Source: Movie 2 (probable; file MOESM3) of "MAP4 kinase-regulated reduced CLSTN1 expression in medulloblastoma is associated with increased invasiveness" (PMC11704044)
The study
The authors examine the expression, subcellular location and function of calsyntenin-1 (CLSTN1), a neuronal membrane protein and kinesin-1 adaptor, in cultured human medulloblastoma cells, and its relation to MAP4 kinases.

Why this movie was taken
It is one of a set of live confocal recordings (63x objective, 488 nm laser) of UW228 cells, a SHH-type medulloblastoma line, stably overexpressing CLSTN1 fused to mNeonGreen. The single greyscale channel shows CLSTN1-mNeonGreen; brighter means more tagged protein. There is one panel, apparently an enlarged region of a larger field. Frames are 30 s apart, and the printed clock runs from 0 to 630 s. Scale bar 5 µm. The file has no descriptive caption, so which of the numbered movies and which cell region it shows is inferred from file order and is uncertain. The methods mention DMSO or a MAP4K inhibitor (P/12k) for such imaging; the treatment here is not stated.

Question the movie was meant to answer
Where is tagged CLSTN1 in this part of the cell, and does its distribution change over about 10 min?

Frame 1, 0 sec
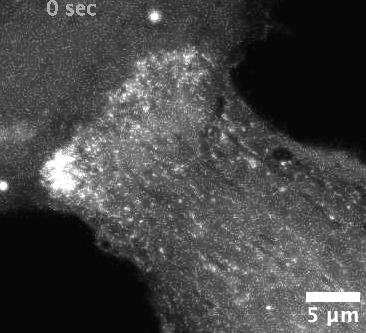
This is one broad end of a spindle-shaped UW228 medulloblastoma cell, spread over or under a dimmer neighbour, with tagged CLSTN1 marking its membrane traffic. CLSTN1 is a single-pass membrane protein. In neurons, its cytoplasmic tail binds kinesin-1 light chains, and cargo such as APP is loaded onto CLSTN1 vesicles in the Golgi and carried outward (PMC6896704). A tumour cell could use the same route to supply its edges with membrane and receptors.

At the start, the protein is already polarised. Small puncta, probably transport vesicles and endosomes, fill the cytoplasm, and some line up along the cell's long axis, as expected if they sit on microtubule tracks. They crowd toward the margin at the contact and merge at one corner into a saturated patch about 3–4 µm across. That patch could be vesicles accumulating at track ends, folded or ruffling membrane, or adhesion-linked membrane. Some of the wider brightness is probably stacking: signal drops by about a third roughly 7–9 µm behind the margin, along a line where the neighbour's outline would continue, so two cells probably overlap in one optical section there. The patch far exceeds that step.

A hazy CLSTN1-rich streak just beyond the corner lies inside the neighbour, beside its probable nucleus in a wider recording of these cells, so it is probably the neighbour's Golgi region. Small round compartments that exclude the tag are probably vacuoles or macropinosomes.

The recording tests whether this peripheral pool stays put, disperses or relocates. Overexpression may exaggerate it, and the drug condition is unknown.

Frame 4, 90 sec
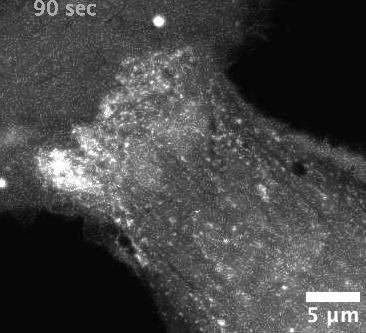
The end of the cell facing its neighbour is remodelling its edge while keeping its CLSTN1-rich corner. A fairly smooth margin becomes lobed within 90 s. By 30 s a small rounded bulge with a tag-poor centre appears beside the bright patch, then becomes a blunt tongue separated from it by a cleft, and the margin farther up pushes out by roughly 1–1.5 µm. This speed suits actin-driven protrusion or ruffling, so folded membrane now seems likelier as part of the patch's brightness. The patch itself stays at the corner but stretches inward, changing shape without dispersing.

Behind the edge, a tag-excluding vacuole shifts inward by about 2 µm, most of it in the last 30 s. A bright cluster appears to move inward by a similar distance, but two clusters lie there at 60 s, so it may not be one object. Even the fastest of these steps is near 0.05 µm/s, far below the roughly 1.6 µm/s of APP carriers moving outward in neurons (PMC6896704), so slow flow of the cortex or cytoplasm is a simpler explanation than a sustained motor run. Vacuole-like compartments also become prominent along the free edge, consistent with macropinocytosis, though no uptake is seen. Most puncta rearrange too much between 30 s samples to be followed, so directed vesicle delivery remains untested.

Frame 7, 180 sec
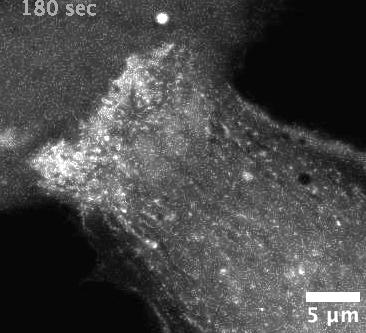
The cell end is spreading its CLSTN1-rich membrane along the contact-facing margin. The lobes merge into a straighter edge, with only a notch left beside the corner. As the saturated patch loosens into a granular, pointed mass by 150 s, a CLSTN1-rich band strengthens along the edge farther up. Bleaching alone would not brighten the band. Folds unfolding, vesicles relocating or membrane shifting in focus could each explain it, and no puncta can be traced from patch to band.

The free side also advances. A dim, thin sheet with fine strands extends about 2–3 µm by 180 s, probably an actin-driven lamella, and vacuole-like spaces there disappear by 150 s. Its low signal suggests that protrusion alone does not concentrate CLSTN1, although thinness also dims it.

The deeper vacuole persists and shifts about 1 µm inward. At 120 s the brightest cluster lies about 2 µm closer to the contact edge than at 90 s, almost where one of the two clusters lay at 60 s, and then barely moves. This may be a swap between two clusters, so it neither supports nor excludes a shared flow.

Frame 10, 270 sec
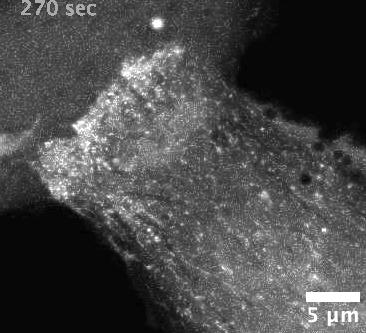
The cell is redistributing CLSTN1-rich membrane along its contact-facing margin while that edge keeps remodelling. The corner patch stays bright until 210 s, then becomes blunter and dimmer. Meanwhile, a bright cap persists at the upper end and spreads along the edge, and a sharp bright point forms beside the reopened notch by 270 s. The enriched sites therefore change within a minute or so, though the margin as a whole stays enriched. Transfer between sites, local unfolding and focus shifts all remain possible.

The neighbour changes too: its hazy CLSTN1-rich streak, probably Golgi, sends a thin curved strand toward the corner by 240 s. That could be a membrane tubule or a surface fold.

The dim sheet on one free flank was transient: it withdraws about 2–4 µm, mostly by 210 s, leaving strands that may be retraction fibres. On the opposite flank, lobes push out and a row of tag-excluding compartments appears beneath them by 270 s, strengthening the case for ruffling and macropinocytosis, although no closure is seen.

Deeper in, a bright cluster moves about 2.4 µm away from the contact while the nearby vacuole stays put. It thus moves independently of bulk flow, perhaps by intermittent transport, but is slow for a sustained motor run.

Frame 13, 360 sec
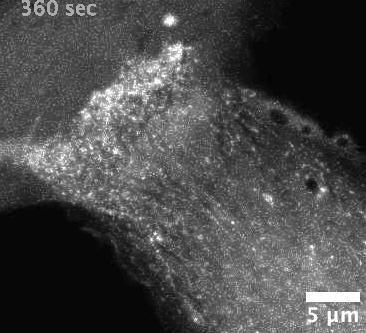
The cell keeps CLSTN1-rich membrane along its contact-facing margin while rebuilding the local hot spots. The notch beside the corner fills in by 300 s. A compact focus brightens on the mid-margin and another near the upper end by 330 s, then both loosen into a granular band by 360 s, leaving the upper tip bright. The margin hardly advances meanwhile, so transient folding of the membrane probably explains these bursts better than mass vesicle arrival, although clustering or focus shifts remain possible.

The former corner patch draws out by about 1–1.5 µm into a point, and by 360 s its signal runs into the neighbour's hazy streak. Because that streak probably lies inside the neighbour, this is more likely one cell overlapping another than two processes joining end to end. From here the signals of the two cells cannot be cleanly separated.

Under the opposite flank, tag-excluding compartments persist, and one appears to enlarge to about 1.5 µm. They fit macropinosomes, though swelling vacuoles would look similar. Deeper in, the bright cluster drifts only about 0.5 µm, so its earlier displacement was not sustained transport.

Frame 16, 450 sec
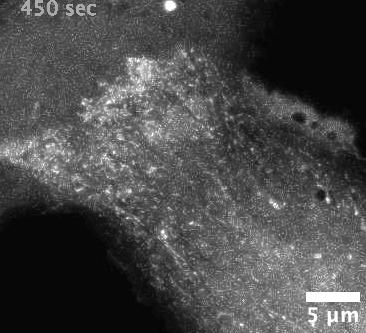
The cell's contact-facing end is breaking its continuous CLSTN1-rich band into separate lobes. The upper tip stays bright at 390 s but dims by 420 s. Granular membrane still occupies it, so signal is lost without retraction, as expected if folds flatten, although endocytosis or a focus shift could look similar. A compact patch remains a few micrometres down the margin, and a recess widens between the lowest lobe and the drawn-out corner. By 420 s the corner and the neighbour's streak form one continuous strip, so the corner's apparent length now includes signal from both cells.

The opposite flank, meanwhile, advances by roughly 1–2 µm as a broad, even sheet, probably an actin-driven lamella. Its three tag-excluding compartments persist and draw closer together inside it. They look like enclosed vacuoles rather than gaps at the edge, but none moves deep inward as a maturing macropinosome often would.

Deeper in, the vacuole and bright cluster both shift about 1 µm away from the contact, so some shared flow is possible after all. Rows of puncta and a short line parallel to the long axis fit microtubule tracks, though directed runs remain unresolved.

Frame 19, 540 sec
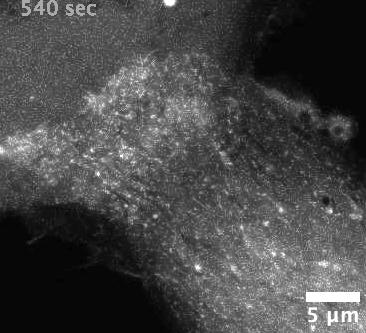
The cell is thinning one lamella while extending another, and its CLSTN1-rich contact margin keeps reshuffling. The flank that had advanced dims sharply between 480 and 510 s around its tag-excluding compartments, but most of its outline stays put and retreats by no more than about 1 µm. It therefore probably thins or drops from focus before it withdraws. One compartment ends up in a knob about 2–2.5 µm wide with a bright rim around a dark centre, strengthening the case for an enclosed vacuole or macropinosome. The rim could be limiting membrane or squeezed cytoplasm. The opposite free flank sends out another dim veil with fine strands by 510 s, so such sheets come and go there.

On the contact margin, the compact patch loosens by 480 s, and a new focus gathers nearer the recess by 540 s, again without much advance. The granular detail of this end softens while deeper puncta stay sharp, so the margin may be flattening or moving out of the focal plane.

Deeper in, a bright punctum, if the same one, shifts about 4 µm away from the contact. Most of that is in the first 30 s, along the earlier line, fitting intermittent track-based transport, perhaps by dynein. Parallel dark streaks near the veil may be actin bundles excluding vesicles.

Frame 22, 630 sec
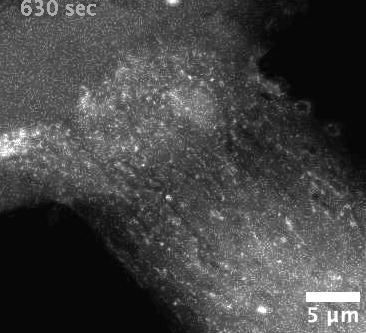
The cell's overlap with its neighbour ends with one bright CLSTN1 strip and a faded margin. The drawn-out corner brightens from 570 s and peaks by 600 s, but it is fused with the neighbour's streak. In the wider recording, the whole strip is about 16 µm long and the neighbour's own part has also brightened since it merged, so this gain cannot be assigned to this cell alone. The margin's upper band had already lost most of its signal and hardly falls further, leaving a small focus beside the recess. The cell end behind it dims and loses grain while deeper cytoplasm keeps its signal and puncta, which argues against bleaching and for flattening, a local focus change or loss of membrane there. No stream of puncta connects the sites.

One free flank now withdraws, its outer part by about 3–4 µm, leaving two separate, dim rings about 1–1.5 µm wide. Both follow compartments that were enclosed at 570–600 s, so they are probably vacuole membranes exposed as cytoplasm drew away, though blebs or retraction remnants could look similar. Opposite, the veil's strands withdraw by 630 s, while punctate cytoplasm fills its base.

Deeper in, a bright punctum, if the same one, ends about 7 µm nearer the contact after uneven steps with a sideways turn, while another drifts about 1.5 µm away. Intermittent outward transport, perhaps by kinesin-1, is possible, but other bright puncta lie within reach at 630 s.

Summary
CLSTN1 is a membrane cargo protein and kinesin-1 adaptor. In this cell it marks scattered puncta, probably transport vesicles and endosomes, and a richer pool at the margin of an end that overlaps a dimmer neighbour. At 0 s the pool is concentrated in a saturated corner patch. By 180 s the patch has loosened and a band has strengthened along the margin, while a dim lamella spreads from one free flank; it withdraws mostly by 210 s. The band forms transient foci until about 360 s, breaks into lobes by 450 s and has lost most of its signal by 540 s. From 360 s the drawn-out corner merges with a CLSTN1-rich streak inside the neighbour, probably its Golgi region, and by 630 s this shared strip is the brightest site. The opposite flank advances by 450 s, dims sharply at 510 s and withdraws by 630 s, leaving ring-like remnants. Deeper puncta mostly drift or rearrange, with a few possible uneven track-based displacements. Actin-driven remodelling probably shapes the edge while vesicle traffic and endocytosis exchange its membrane, but neither actin nor cargo is labelled.

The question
The movie answers this partly. Tagged CLSTN1 lies in puncta throughout this cell end and is enriched at the periphery overlapping the neighbour (0, 180 and 360 s), although part of the broad brightness there is probably two cells stacked. Its distribution clearly changes: the corner patch disperses into a granular mass as a band strengthens (0 to 180 s), and the band becomes lobed and fades (360 to 540 s). The bright strip at 630 s is shared with the neighbour, so it is not clear evidence that this cell moved CLSTN1 there. Bleaching alone cannot explain early gains in the band during losses in the patch. Late in the movie the neighbour's diffuse signal has risen by about a fifth while this cell end loses signal and fine grain, so a change in depth may contribute. The movie does not show whether vesicle delivery, membrane folding, clustering or focus shifts cause these changes, since 30 s sampling loses most puncta. The treatment is unstated and there is no matched comparison, so it says nothing about MAP4K inhibition.

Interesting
First, the spreading side sheets carry little CLSTN1, whereas the cell's end is rich in it. Contact is not needed for this: in a wider recording of the same cells, this cell's opposite free end is also rich in CLSTN1 and vacuoles. The protein probably gathers at the ends of the cell, with thickness and overlap adding to the pattern (moderate confidence). A general membrane dye, an actin marker and z-stacks would test this.

Second, a bright punctum stays within about 1.2 µm of the deeper tag-excluding vacuole from 330 to 600 s while the vacuole moves about 2 µm; the vacuole is faint by 630 s. It may be an endosome docked to the vacuole (moderate confidence). Earlier neighbouring puncta vary in position and may be different ones. Rab5, Rab7 or LAMP1 markers with faster imaging would help.

Third, dim rings remain at the retracting flank at 630 s, and they follow compartments enclosed there at 570 and 600 s. They are probably vacuole membranes, though blebs or retraction remnants are possible (moderate confidence that they are membrane, low on identity). Fluid-phase dextran would reveal uptake, and a membrane dye with z-stacks would show whether they are enclosed.

